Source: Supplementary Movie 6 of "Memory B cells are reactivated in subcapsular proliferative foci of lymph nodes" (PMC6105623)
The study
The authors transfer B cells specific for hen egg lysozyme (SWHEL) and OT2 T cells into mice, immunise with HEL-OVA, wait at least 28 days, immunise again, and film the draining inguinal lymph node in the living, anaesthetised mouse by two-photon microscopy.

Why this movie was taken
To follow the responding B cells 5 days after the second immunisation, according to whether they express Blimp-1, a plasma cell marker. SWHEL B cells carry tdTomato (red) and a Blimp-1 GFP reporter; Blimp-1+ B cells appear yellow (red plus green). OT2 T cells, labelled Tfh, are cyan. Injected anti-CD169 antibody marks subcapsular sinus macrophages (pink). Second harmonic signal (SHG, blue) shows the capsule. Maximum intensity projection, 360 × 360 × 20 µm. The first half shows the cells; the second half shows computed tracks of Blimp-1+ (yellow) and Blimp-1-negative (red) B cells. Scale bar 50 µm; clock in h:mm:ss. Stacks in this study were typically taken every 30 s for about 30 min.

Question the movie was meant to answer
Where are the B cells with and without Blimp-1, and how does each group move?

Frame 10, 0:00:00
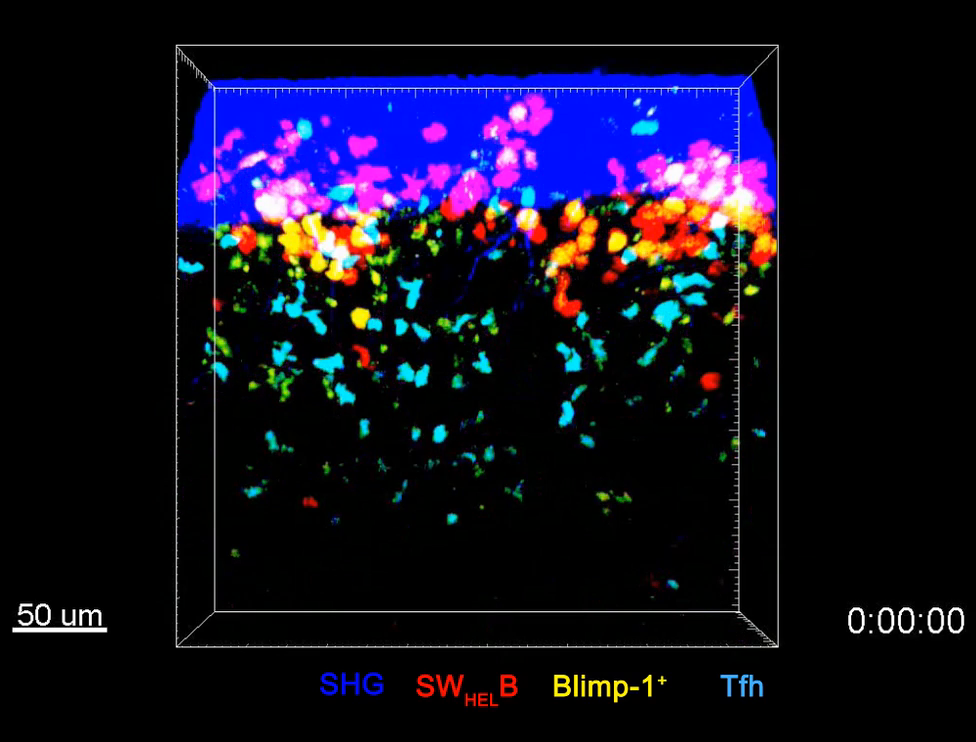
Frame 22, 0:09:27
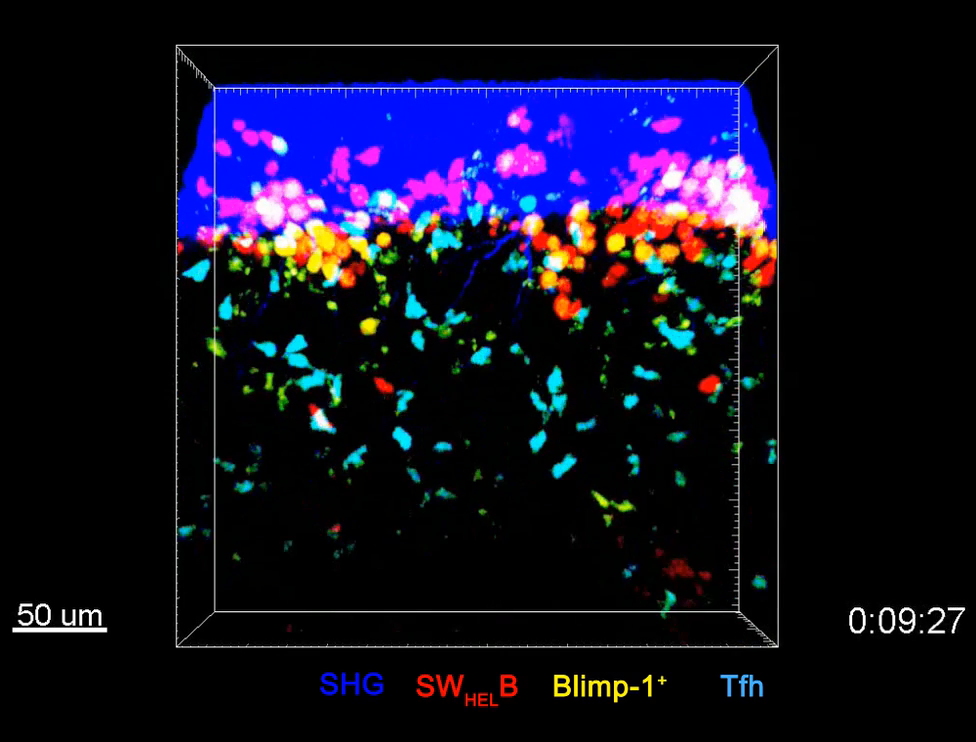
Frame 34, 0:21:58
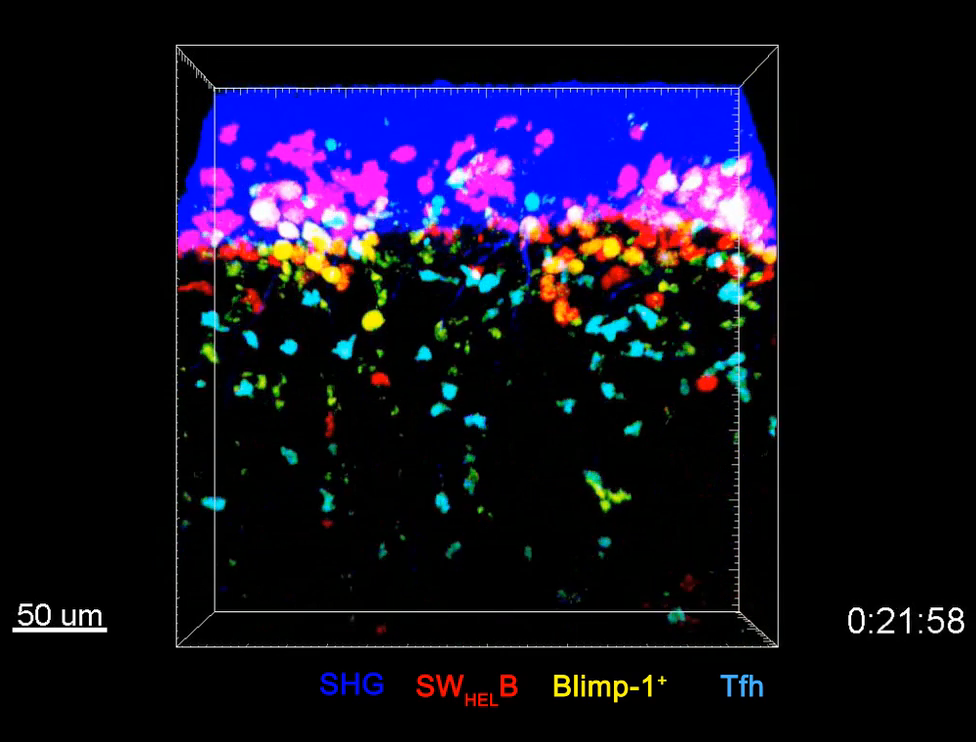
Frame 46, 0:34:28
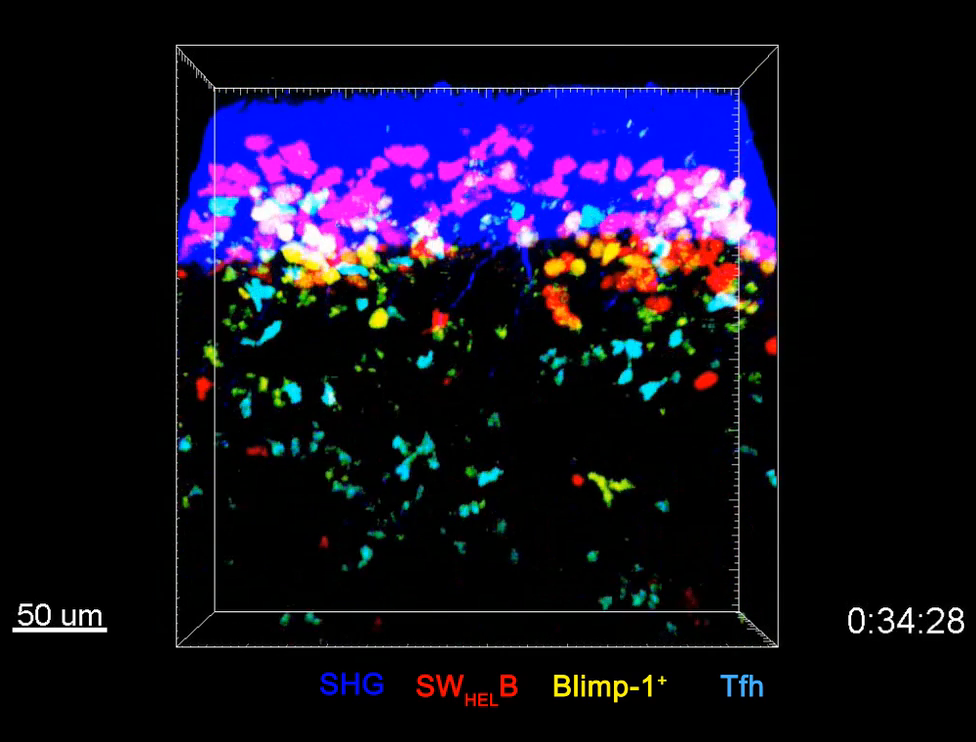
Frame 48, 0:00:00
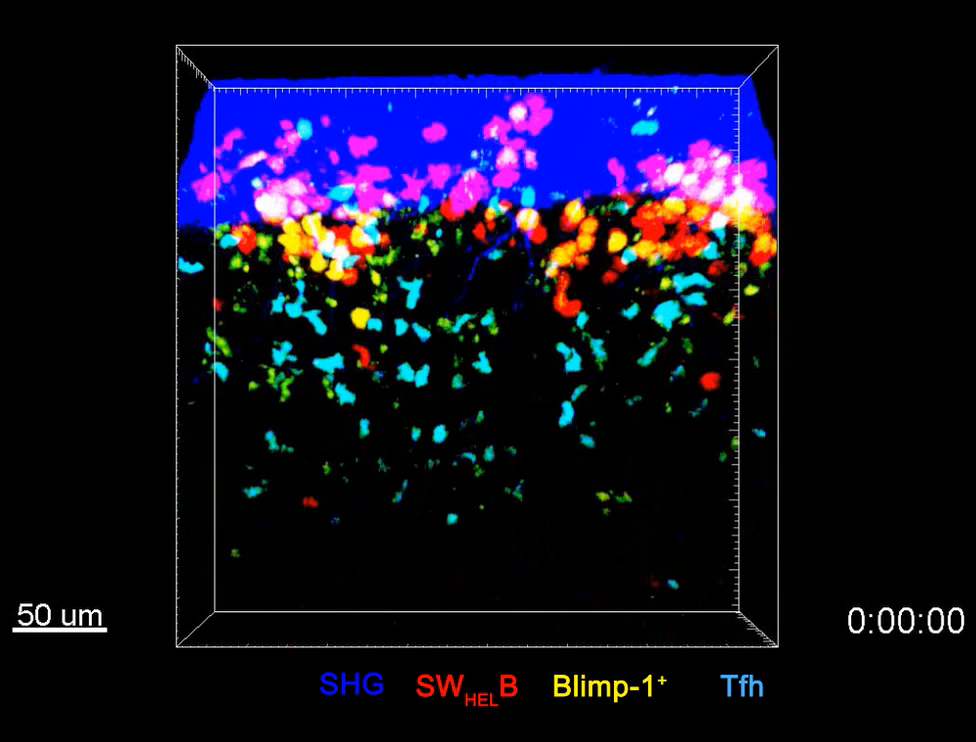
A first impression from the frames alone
Stationary Blimp-1+ foci form within a band that Blimp-1-negative B cells continuously patrol. Frames show compact Blimp-1+ paths grouped in two main foci for about 35 min, while long Blimp-1-negative paths criss-cross the same band and the gap between foci. Plasmablasts are classically expected to leave for the medulla (established knowledge). Retention under the capsule beside motile, Blimp-1-negative relatives suggests a local site of reactivation and differentiation (inference). Location alone cannot explain the difference in motility.

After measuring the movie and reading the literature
Arrested plasma cells among roaming B cells: published
Five days after a booster, most B cells carrying the plasma-cell marker stay in place in clusters under the lymph node capsule while most B cells without it move through the same space; this is real, but it is the source paper's own stated and plotted result.

What cannot be tested comes first. No other opened movie carries a Blimp-1 label, and a 35-minute projection cannot show where cells arose, whether they touch macrophages, or whether they leave later. One of my own tests also went the other way: linking cells frame to frame inside the foci found no difference between the classes (p=0.91), which I attribute to identity swaps among packed neighbours.

With that stated, the observation is real in this field. B cells with Blimp-1 lie in compact groups beneath the capsule and mostly stay where they are. With drift taken from green granules that belong to neither class, 48 of 64 Blimp-1+ cell seeds in the two foci held position over about 21 minutes, against 6 of 37 Blimp-1-negative seeds and 0 of 17 T-cell seeds. Chance for a random spot was 13 to 24% for Blimp-1+ cells because they are dense. Density-corrected overlap gives the same order in both foci (0.51 v 0.21; 0.42 v 0.13), under four ways of handling drift. Seeds came from two start frames, so some cells count twice. By eye, single round cells persist from frame 14 to 46.

The picture has limits. A quarter of Blimp-1+ seeds failed the test. The stretch between foci is densely crossed by red tracks, but it holds a few Blimp-1+ cells, and the class difference there is weak and depends on registration. The right focus is subdivided. The foci are present from the start, so their formation is not seen. Static autofluorescent macrophages may account for a few yellow objects, as similar patches occur in Movie 4.

The interpretation is partly supported. Most Blimp-1-negative cells in the same footprint move on, so location alone is a poor explanation of arrest. Local reactivation and differentiation is supported by the paper's Ki67, Bcl-6, day-3 reporter and sequencing data, not by this movie. Retention beyond 35 minutes is inference.

Nothing in the observation is new. The source paper, PMC6105623, states it in the text and in the movie's description, and Figure 5 plots these very tracks; Supplementary Figure 6 models both groups. Sessile, clustered plasma cells are also known in bone marrow. The labels in Figure 5c and 5e are reversed relative to the curves. What remains open, and is only a guess, is whether each patch is a local clone.

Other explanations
1. Drift, crowding or projection artefact: about 7%. For: chance hold rate for Blimp-1+ is already 13-24% in foci; linking found no difference there, probably from identity swaps at 63 s spacing (inference). Against: difference survives four registration choices and density correction in both foci.
2. Static autofluorescent macrophages scored as Blimp-1+: under 10% for most cells. For: the paper notes such macrophages; Movie 4, with no Blimp-1 in its legend, has static irregular yellow patches (0.53-0.62 at lag 20). Against: here the cells are smooth, round and distinct from granular green debris. No spectral test is possible.
3. Pause before leaving for the medulla within hours: about 20%, compatible with the motility split; photoconversion of foci needed.
4. Location alone causes arrest: about 5%. Blimp-1-negative cells in the same footprint mostly move on (31 of 37 seeds); microscopic differences in depth or macrophage contact within a focus are untested.

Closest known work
PMC6105623 (opened; source): same movie, same observation, quantified, same local-reactivation idea. Nothing in the observation is left as new.
PMC11186632 (opened, passages): long-lived plasma cells in bone marrow are sessile and clustered; other organ and cell stage. It cites Fooksman 2010 on lymph node plasma cell migration, which I could not open.
PMC11466647 (opened, passages): marrow plasma cells displace less than B cells, 62% at 0.21 um/min; other organ.
PMC9072412 (opened, passages): Prdm1-GFP reporter B cells near the subcapsular sinus after primary immunisation; about recycling memory cells.
PMC6804911 (opened, passages): commentary on the subcapsular foci, no motility data.
Coffey 2009 (named by the reviewer; not opened): outer-follicle proliferation in the primary response.

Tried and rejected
Nearest-neighbour linking: over the field 7.6 um per 5 frames for 71 Blimp-1+ tracks v 9.8 um for 110 negative, but no difference inside foci (p=0.91). I set it aside because neighbours in packed foci are closer than the linking gate of about 14 um, but it remains a result against my reading.
Registration bias: the Blimp-1+ mask could favour its own class; repeated with green granules, the negative mask and none. Order kept in both foci under all four; not in the gap without registration.
Movie 4 yellow patches as a replicate: rejected, Blimp-1 not in the legend and shape irregular.
SHG edge as drift reference: erratic values, dropped.
Red component widths in the track still: 24 of 35 are 40 px or less, but most red tracks merge into one 607 px component, so this cannot be compared with yellow.

